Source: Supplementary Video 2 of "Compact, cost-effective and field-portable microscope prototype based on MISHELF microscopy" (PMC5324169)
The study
The authors build a portable lensless holographic microscope that lights the sample with infrared, red and blue lasers at once, reconstructs phase images by computer, and test it on a resolution target, live sperm and flowing microbeads.

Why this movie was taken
It belongs to four videos of one live swine sperm sample, comparing single blue illumination with the three-wavelength method, each in positive and negative phase contrast. By file order this should be blue only, negative contrast; no label in the frames confirms it. Semen was kept at 37 °C for 10 min, diluted in Acromax and loaded in a 100 µm deep counting chamber. No stain: grey level shows reconstructed phase. Single panel, about 300 × 300 µm, no scale bar or clock. Sperm heads are about 6 × 9 µm, total length about 55 µm. Recording lasted 2 s, about 10 ms per frame; frames appear duplicated in the file.

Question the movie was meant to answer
How do the sperm cells move in the chamber, and how well are heads and tails seen against the background with this illumination?

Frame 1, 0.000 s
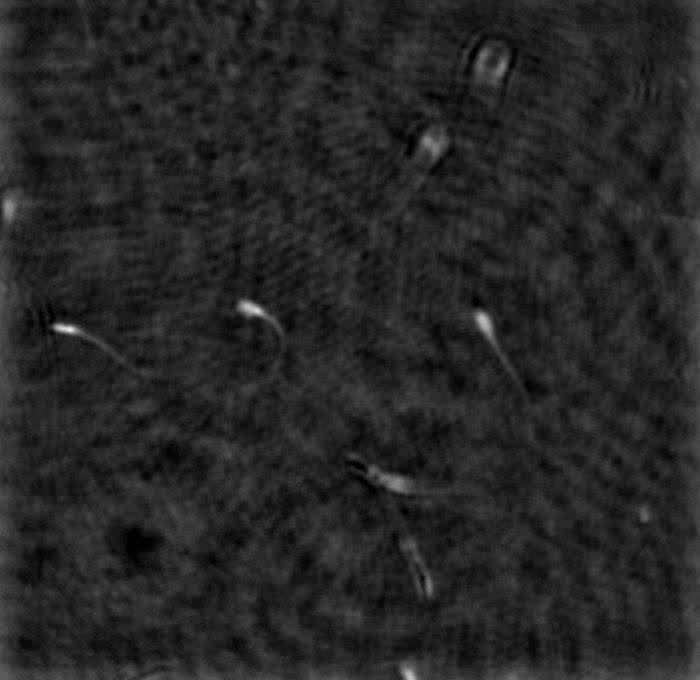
These are living boar sperm, each a cell stripped down to deliver DNA. A flat, paddle-shaped head holds tightly packed chromatin under an acrosomal cap; behind it, a mitochondria-wrapped midpiece leads into a long flagellum. From other work, dynein motors powered by ATP slide the axoneme's microtubule doublets, and regulated sliding becomes a bending wave that travels from head to tail tip and pushes the cell head-first. The movie asks how these cells swim in a 100 µm deep chamber, where they can move in three dimensions, and whether unstained heads and tails stand out.

Three sperm near mid-field are sharp, their dense, thick heads giving the strongest phase signal. Their flagella are caught in different shapes, one nearly straight, one gently curved and one strongly hooked, as expected of cells at different beat phases, though a single frame cannot prove motility. The left cell's narrow head is probably tilted edge-on, while the right cell's looks broader. Below mid-field a fourth sperm, with a dense head and a tail trailing behind it, lies end to end with a second, dark-edged body, so the two are hard to separate. The thin distal tails fade into the background because they delay light little, or perhaps because they leave the focal plane. Other sperm appear as broad, fringed shapes, so they probably lie at other depths.

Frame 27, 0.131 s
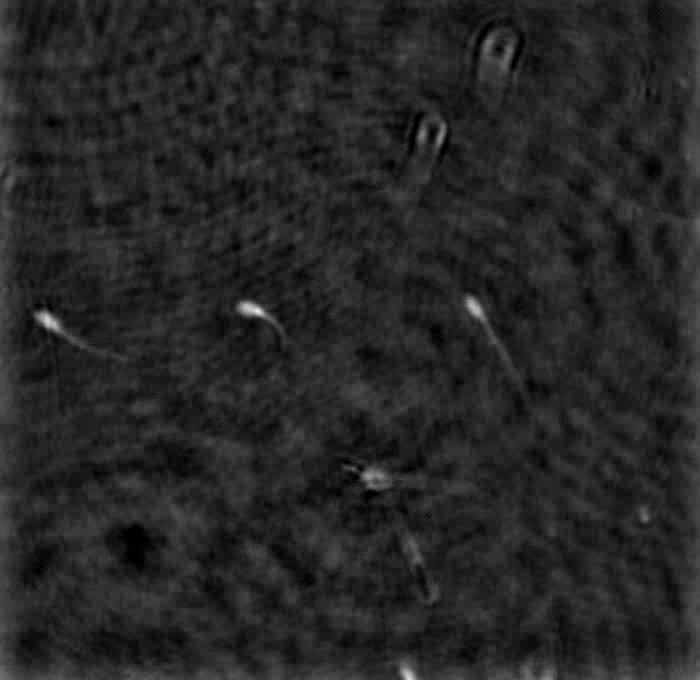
The sharp sperm are swimming head-first, while their hooked neighbour stays in place. The left cell advances roughly 8 µm, about one head length, or some 60 µm/s, and the right cell about 6 µm, nearer 50 µm/s. The right cell's head swings to one side and back as it goes. This is the yaw expected when a bending flagellum pushes sideways on the fluid and the head recoils. The sperm below mid-field moves at a similar pace, some 8 µm, toward the dark-edged body in front of it, which does not travel.

The left cell's narrow head dims, then returns brighter and broader, supporting the earlier edge-on reading. The right cell's head briefly fades to an outline before recovering. The flat heads are probably rolling about the swimming axis, though passing through other depths could add to this.

The hooked cell keeps its bend near the head throughout, so that shape is not a passing beat phase as I first suggested; the cell may be immotile, stuck, or bent by damage. Deeper or shallower sperm near the top also creep head-first, so motility is not confined to the focal plane.

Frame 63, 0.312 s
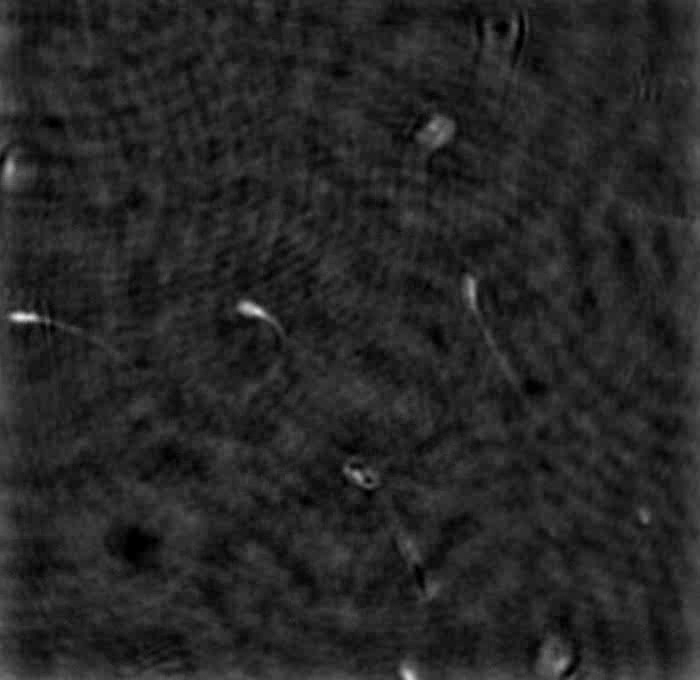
The two sharp swimmers near mid-field keep progressing while their heads swing and probably roll. The left cell advances about 10 µm (roughly 55–60 µm/s) and turns its head toward the tail's opposite curve, changing its heading by about 30°. The right cell covers about 8 µm, a slower 40–45 µm/s, and its head also swings. Both heads fade midway and are bright again within about 30 ms; the right one then dims again near 0.29 s. The hooked neighbour keeps steady contrast, so this is not a whole-image change. A flat head turning edge-on fits best, since a three-dimensional flagellar beat can twist the whole cell, but tilt or a brief depth change could contribute.

The hooked cell's head and proximal bend stay put, and its thin distal tail holds the same curve as far as it can be followed, so no beat is detectable there.

Below mid-field, the fourth sperm moves on about 10 µm until its head overlaps the dark-edged body, and the two become one shape that flickers between bright and hollow. Out of focus, one sperm moves in from the lower edge, another continues toward the top, and a third creeps along the left edge, their contrast flickering as they travel.

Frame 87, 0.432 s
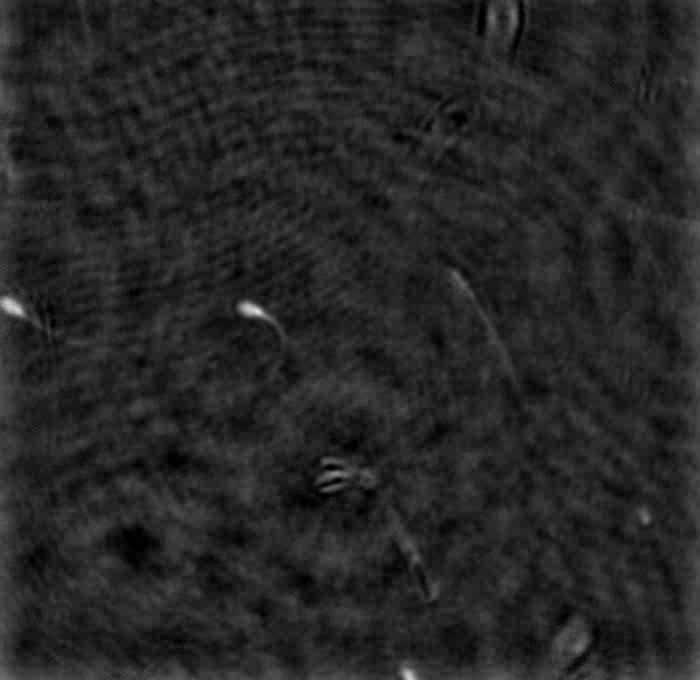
The sharp swimmers keep beating and turning head-first. The left cell advances about 6 µm and reaches the edge of the field. Its head nearly vanishes at 0.332 s, is a thin sliver 20 ms later, then brightens and broadens by 0.432 s. The right cell travels a similar distance: its head is broad at first, then fades to a sliver by 0.432 s. The two cells thin at different moments, so each probably rolls on its own cycle, driven by its own flagellum. The right head tips one way and back every 20–40 ms, so the beat is probably a few tens of hertz, though 10 ms sampling gives only about three frames per cycle.

The hooked cell's head, neck and visible tail hold their shape.

Below mid-field, the fourth sperm crosses the stationary body: at 0.402 s its head points obliquely out of the overlap, and by 0.432 s two hollow, fringed outlines lie side by side. One body therefore passes over or under another. Another blurred cell moves in from the lower edge, while one near the top loses contrast with little net travel, perhaps through rolling or changing depth.

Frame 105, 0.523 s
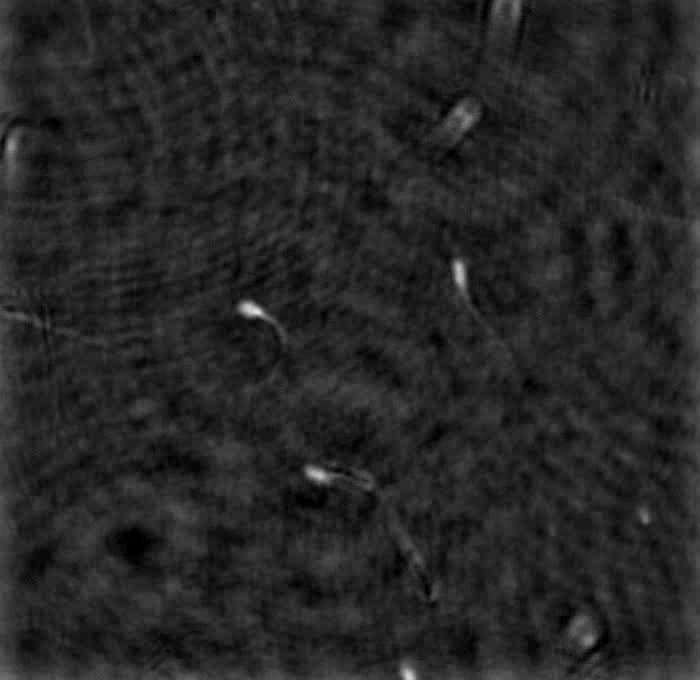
The sperm below mid-field swims clear of the stationary body it has been crossing. Its head separates as a compact, bright shape by about 0.47 s and advances some 7–8 µm by 0.523 s, in line with its earlier pace, while the body behind stays in place as a dark-cored outline. The head had looked hollow and fringed just before, so the cell probably also changed tilt or depth during the crossing.

The left swimmer's head is crossing the edge of the field, exposing its nearly straight, trailing flagellum. The right swimmer gains only about 3 µm while its head turns about 25° relative to the tail. Its head becomes a dark outline at 0.447 s, then brightens and broadens. That darkening is puzzling, because an edge-on head should be narrower but not fainter, so depth changes or phase reconstruction probably add to rolling.

The hooked cell's head and neck remain fixed. Near the top, a blurred sperm recovers contrast with a short head-first advance.

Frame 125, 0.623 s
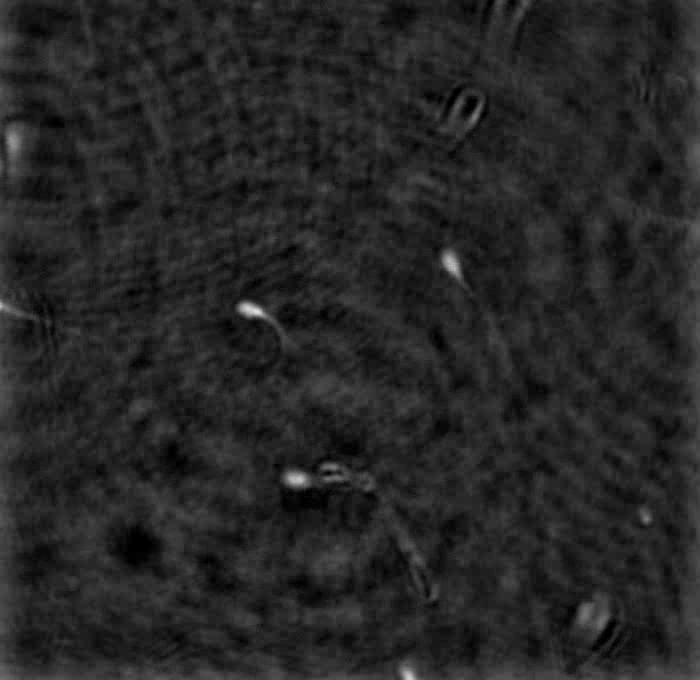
The sperm below mid-field is now clear of the other body and plainly swimming head-first, advancing about 7–8 µm. Averaged since the start it makes some 65 µm/s, faster than its right-hand neighbour. Its head is not held in focus: it becomes an outline at 0.538 s, is dark-centred by 0.573 s, and returns compact and bright by 0.608 s. An edge-on turn alone would not hollow the head out, so it probably passes through focus while rolling or pitching, with reconstruction reversing its contrast. The patch behind it stays put while it moves away, so that patch is probably another cell, held in place.

The right swimmer gains about 5–6 µm. Its head thins to a sliver at 0.558 s, then broadens as it swings about 15°, and its tail bends to a new shape, consistent with continued beating and recoil. The departing left cell's visible flagellum shortens more than its earlier speed explains, so its distal part probably beats out of focus.

The hooked cell's head and proximal bend remain fixed.

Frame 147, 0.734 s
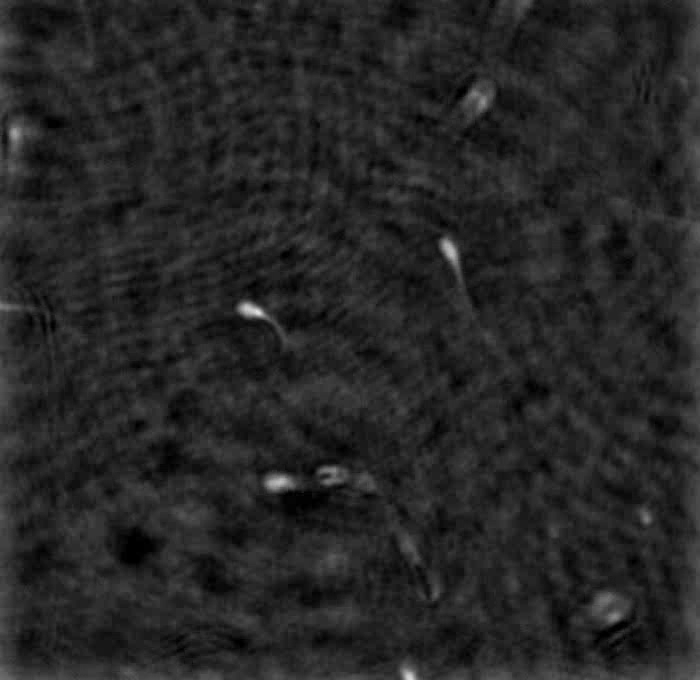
The two in-focus swimmers add large head swings to steady forward progress. The sperm below mid-field swings its head about 45° and back within about 35 ms, while gaining about 7 µm (roughly 65 µm/s), so the swing costs it no speed on average. Such recoil probably comes from large bends near the neck. Its head hollows at 0.698 s, about 125 ms after the last time, then is solid again by 0.714 s. The fringed patch behind it still does not travel; its changing texture may be the swimmer's tail passing over it, or that cell's own movement.

The right swimmer gains about 5–6 µm. Its head is a dark silhouette at 0.683 s and a thin sliver at 0.698 s, having faded near 0.44 and 0.558 s. This repeat, every 120–140 ms, suggests a rotation cycle rather than random drift through focus; if a flat head turns edge-on twice per turn, the cell would roll at about 4 Hz.

The hooked cell's unchanged head and bend keep it a useful control. Near the top, the blurred sperm moves about 6 µm head-first as its hollow head fills in.

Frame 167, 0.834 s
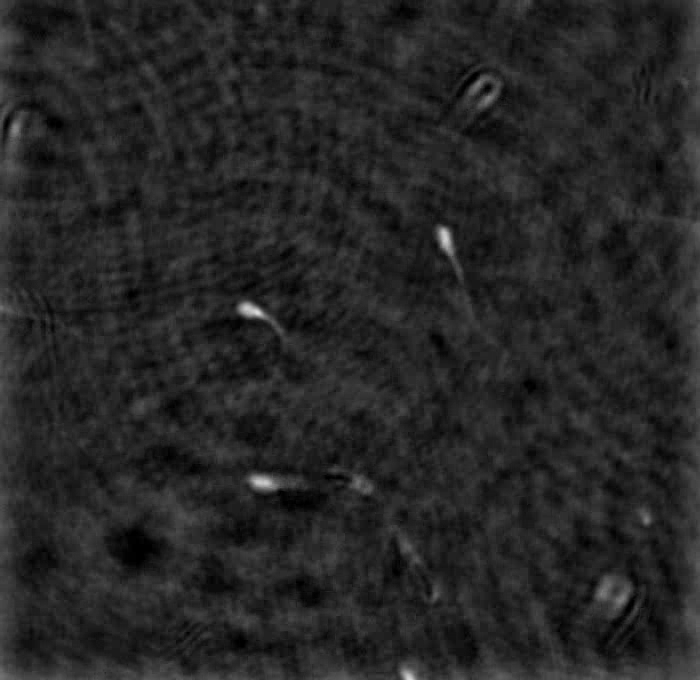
Both in-focus swimmers complete another cycle of head dimming and recovery while pushing forward. The right cell advances about 5 µm (roughly 55 µm/s) and swings its head about 20°. Its head fades at 0.799 s, reverses to a dark silhouette at 0.819 s, and is bright again 15 ms later. That is about 120 ms after the last fade, as before, which strengthens the case for regular rolling. Reversal without a jump in position also makes a simple change of depth less likely. An edge-on head gives light a longer path through dense chromatin, so its phase may wrap, which could explain the darkening I had found puzzling. The tail is visible further back as the head dims, as if more of it then lies in the focal plane.

The sperm below mid-field gains about 7 µm, its head hollow at 0.799–0.819 s, so its cycle is about 110 ms. The patch behind it loses contrast at 0.769 and 0.834 s, probably as the beating tail crosses it. The hooked cell is unchanged, while blurred sperm near the top and at lower right edge forward.

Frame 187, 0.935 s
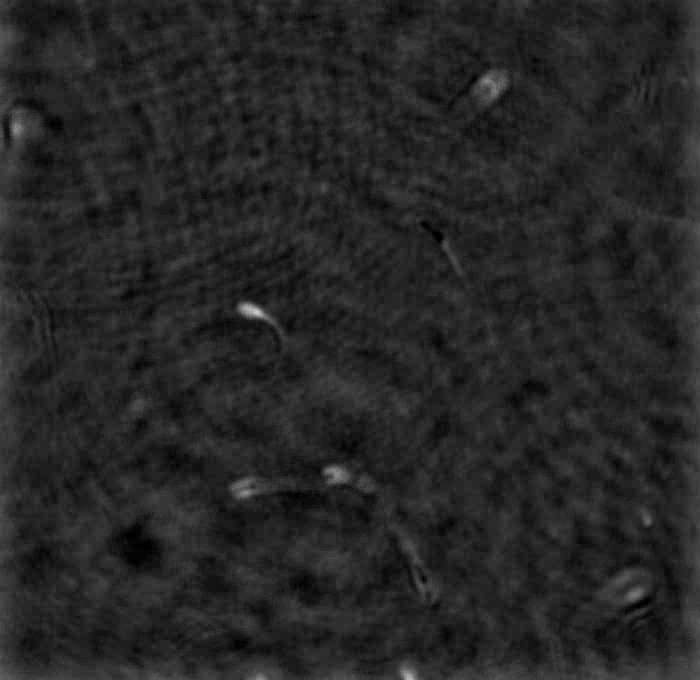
Both in-focus swimmers keep pushing head-first through another head-contrast cycle. The right cell advances about 5–6 µm while its head turns about 25°, then becomes a dark silhouette at 0.920–0.935 s. The lower cell gains about 8 µm. Its compact head broadens, hollows at 0.920 s and partly refills as two lobes, so it may also be tilting or leaving focus.

Both fades come about 110 ms after the last, as rolling would predict, but they now coincide for a fourth time. I treated them as independent rolls; similar roll rates could explain this, but a shared reconstruction effect may contribute. It cannot explain everything: the hooked cell stays bright, and the blurred sperm near the top fades earlier, at 0.869 s, before refilling.

The stationary patch alternates between a dark-centred outline and a bright, head-like bulb. It is probably another sperm held in place but rocking, so I may have overcredited the passing tail. The hooked cell's tail holds its curve behind the fixed neck, giving no sign of a beat.

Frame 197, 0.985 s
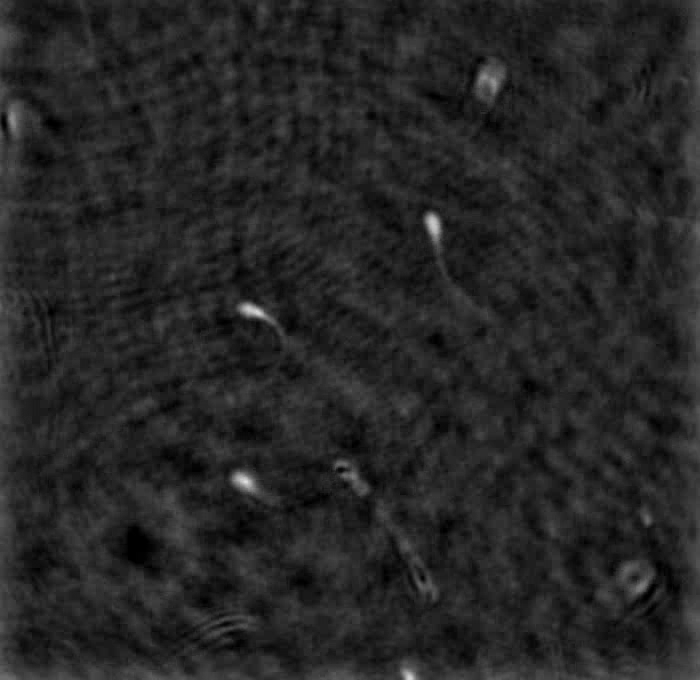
The two in-focus swimmers swing their heads from one beat to the next while keeping their usual pace, as expected when each flagellar bend makes the head recoil. The right cell's head swings about 25° at 0.960 s, returns by 0.970 s and swings again by 0.985 s, gaining about 2.5 µm. The lower cell makes two similar swings and gains about 3 µm. That is roughly one swing per 25 ms, or 40 Hz; with 10 ms sampling, this is rough. The blurred sperm near the top rocks at the same moments, so shared timing may partly reflect sampling.

Both sharp heads are bright again by 0.945 s, and the right one then broadens, consistent with rolling out of an edge-on view. The anchored cell behind the lower swimmer instead hollows from 0.970 s, while the hooked cell is unchanged. New fringes near the lower edge probably mark another out-of-focus sperm entering.

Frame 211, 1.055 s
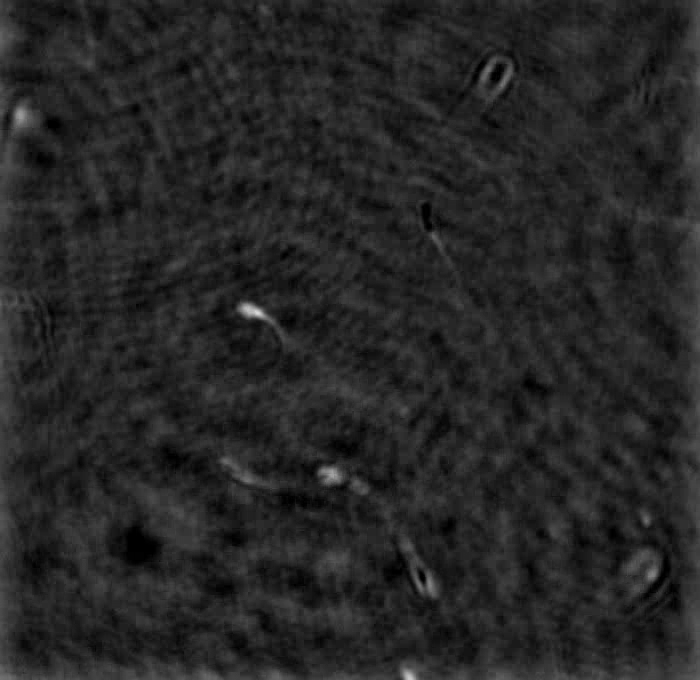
Both in-focus swimmers drive forward through another roll, and the right cell shows its stages in order. Its bright head narrows at 1.030–1.045 s, then reverses to a dark silhouette by 1.055 s, roughly 120–130 ms after the last reversal. Narrowing first, with only about 3–4 µm of travel, is what a flat head turning edge-on should show, with phase wrapping probably causing the reversal. Its tail alternates between curved and straighter about every 25–35 ms, supporting the faster beat of very roughly 30–40 Hz.

The lower cell swings its head about 50° by 1.020 s, then gains most of its 5 µm advance as its head thins and fades into the line of its curved flagellum. Behind it, the anchored cell does the opposite: its hollow head fills in by 1.045 s and shifts sideways about 5 µm around a fixed rear part, so it is rocking on its attachment. These opposite changes argue against a shared reconstruction effect.

The lower-edge fringes have faded, so my "entering sperm" remains unconfirmed.

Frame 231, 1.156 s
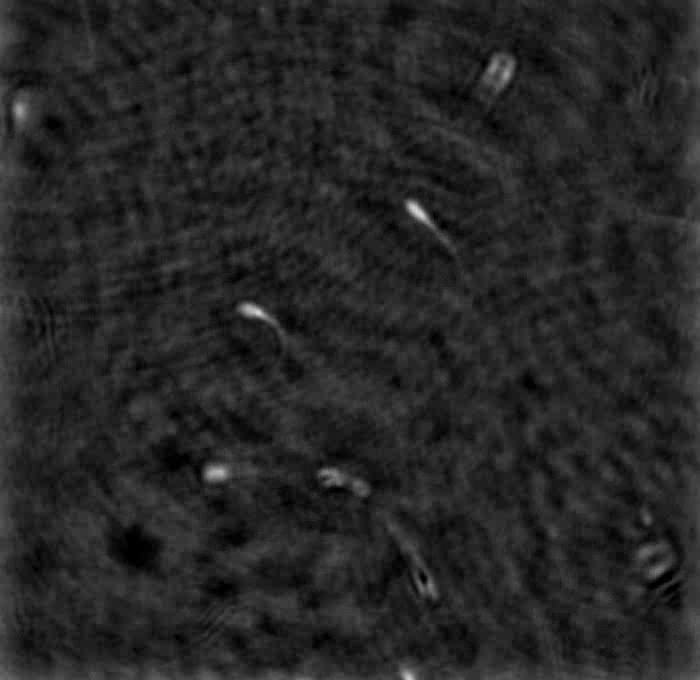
Both in-focus swimmers come out of their dim phase and push on, the right gaining about 5–6 µm and the lower about 8 µm. The right cell's head stays a dark silhouette through 1.070 s, then is bright by 1.090 s with almost no travel. Such a quick reversal in place fits phase wrapping in an edge-on head better than a depth change. The head then broadens as the cell probably rolls onward, and turns about 35° by 1.156 s. The lower cell's head also refills by 1.090 s, then alternates between oblique and aligned with its path every 15–20 ms, giving a beat of roughly 30 Hz.

The anchored cell reverses oppositely: its head is a narrow, dark slit from 1.090 to 1.121 s, then bright and lobed again. Its previous hollowing began about 120 ms earlier, so "rocking" was probably incomplete: this cell may also be rolling, its flagellum driving it against its attachment. The hooked cell and the stationary dark-centred body below hold their contrast, which again argues against a whole-image cause.

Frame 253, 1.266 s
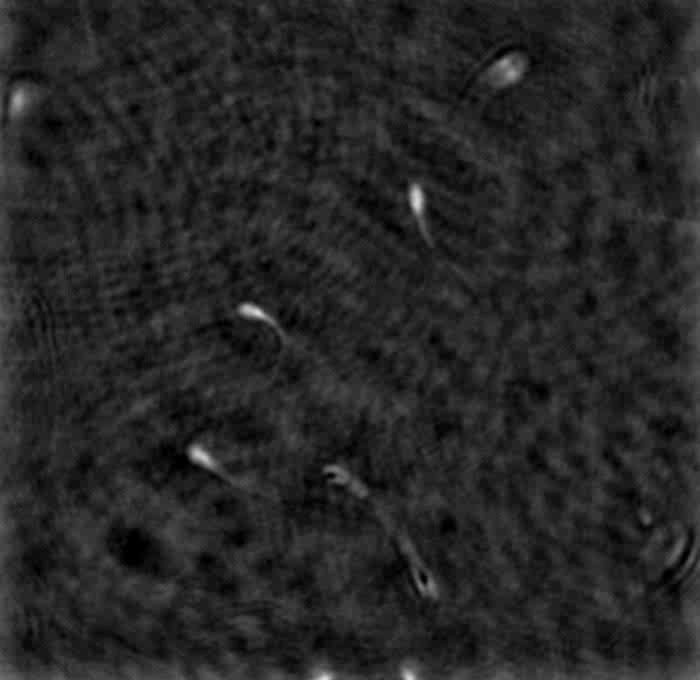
The free swimmers go through another roll, and their cycles now differ from the anchored cell's. The right cell gains about 5–6 µm. Its head narrows to a sliver at 1.176–1.211 s, about 120–140 ms after its last silhouette, then broadens and swings about 35° as its flagellum bends. This time it narrows without reversing to dark, so phase wrapping probably depends on exact tilt or depth. The lower cell's head splits into lobes at 1.191 s, goes dark at 1.211 s and is bright by 1.231 s; it gains about 9 µm and ends pointing about 40° off its earlier axis.

The anchored cell's head is also dark at 1.176–1.211 s, only about 90 ms after its last darkening. Its opposition to the swimmers, which I used against a shared artefact, was therefore temporary; unequal cycle lengths are better evidence that each flagellum drives its own cell.

The hooked cell's head stays fixed. A second bright spot flickers at the lower edge, possibly another head entering.

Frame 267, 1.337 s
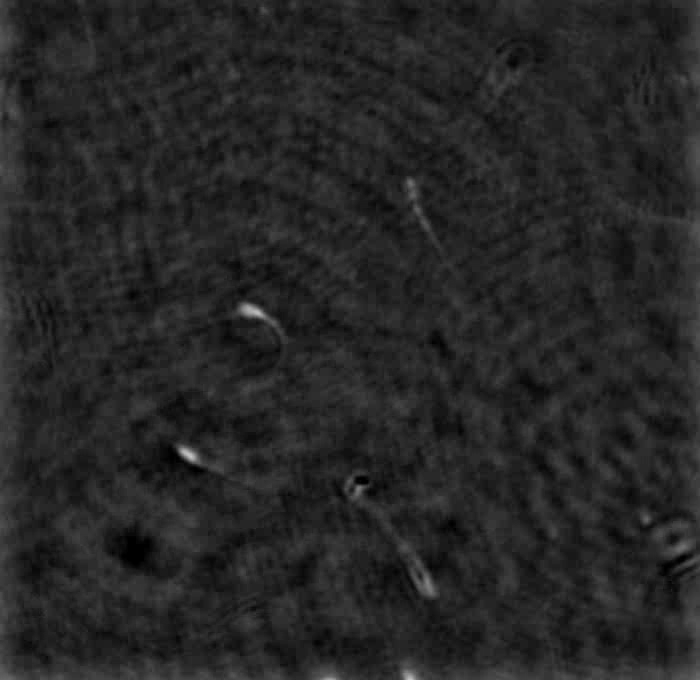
The anchored cell swings rather than completing another clear roll. Over about 70 ms, its head sweeps steadily some 10 µm sideways and back toward the fixed part behind it, probably because its flagellum still pushes while the cell is held. The head is dark-cored from 1.276 s onward and never refills, so the roughly 90 ms cycle I inferred was not a stable rolling rhythm; tilt or a depth change may hold it dark.

The lower free swimmer gains about 5 µm. Its head swings some 20° and back within 25 ms, again fitting a fast beat, then reverses to dark at 1.312–1.327 s, about 100–115 ms after last time, and is bright 10 ms later. The right cell advances only 2–3 µm before fading to a sliver at 1.327–1.337 s, leaving its tail easier to follow. The blurred sperm near the top also hollows and fades, so a shared reconstruction effect may contribute, although the hooked cell stays bright. The lower-edge spot merely flickers, leaving an entry unconfirmed.

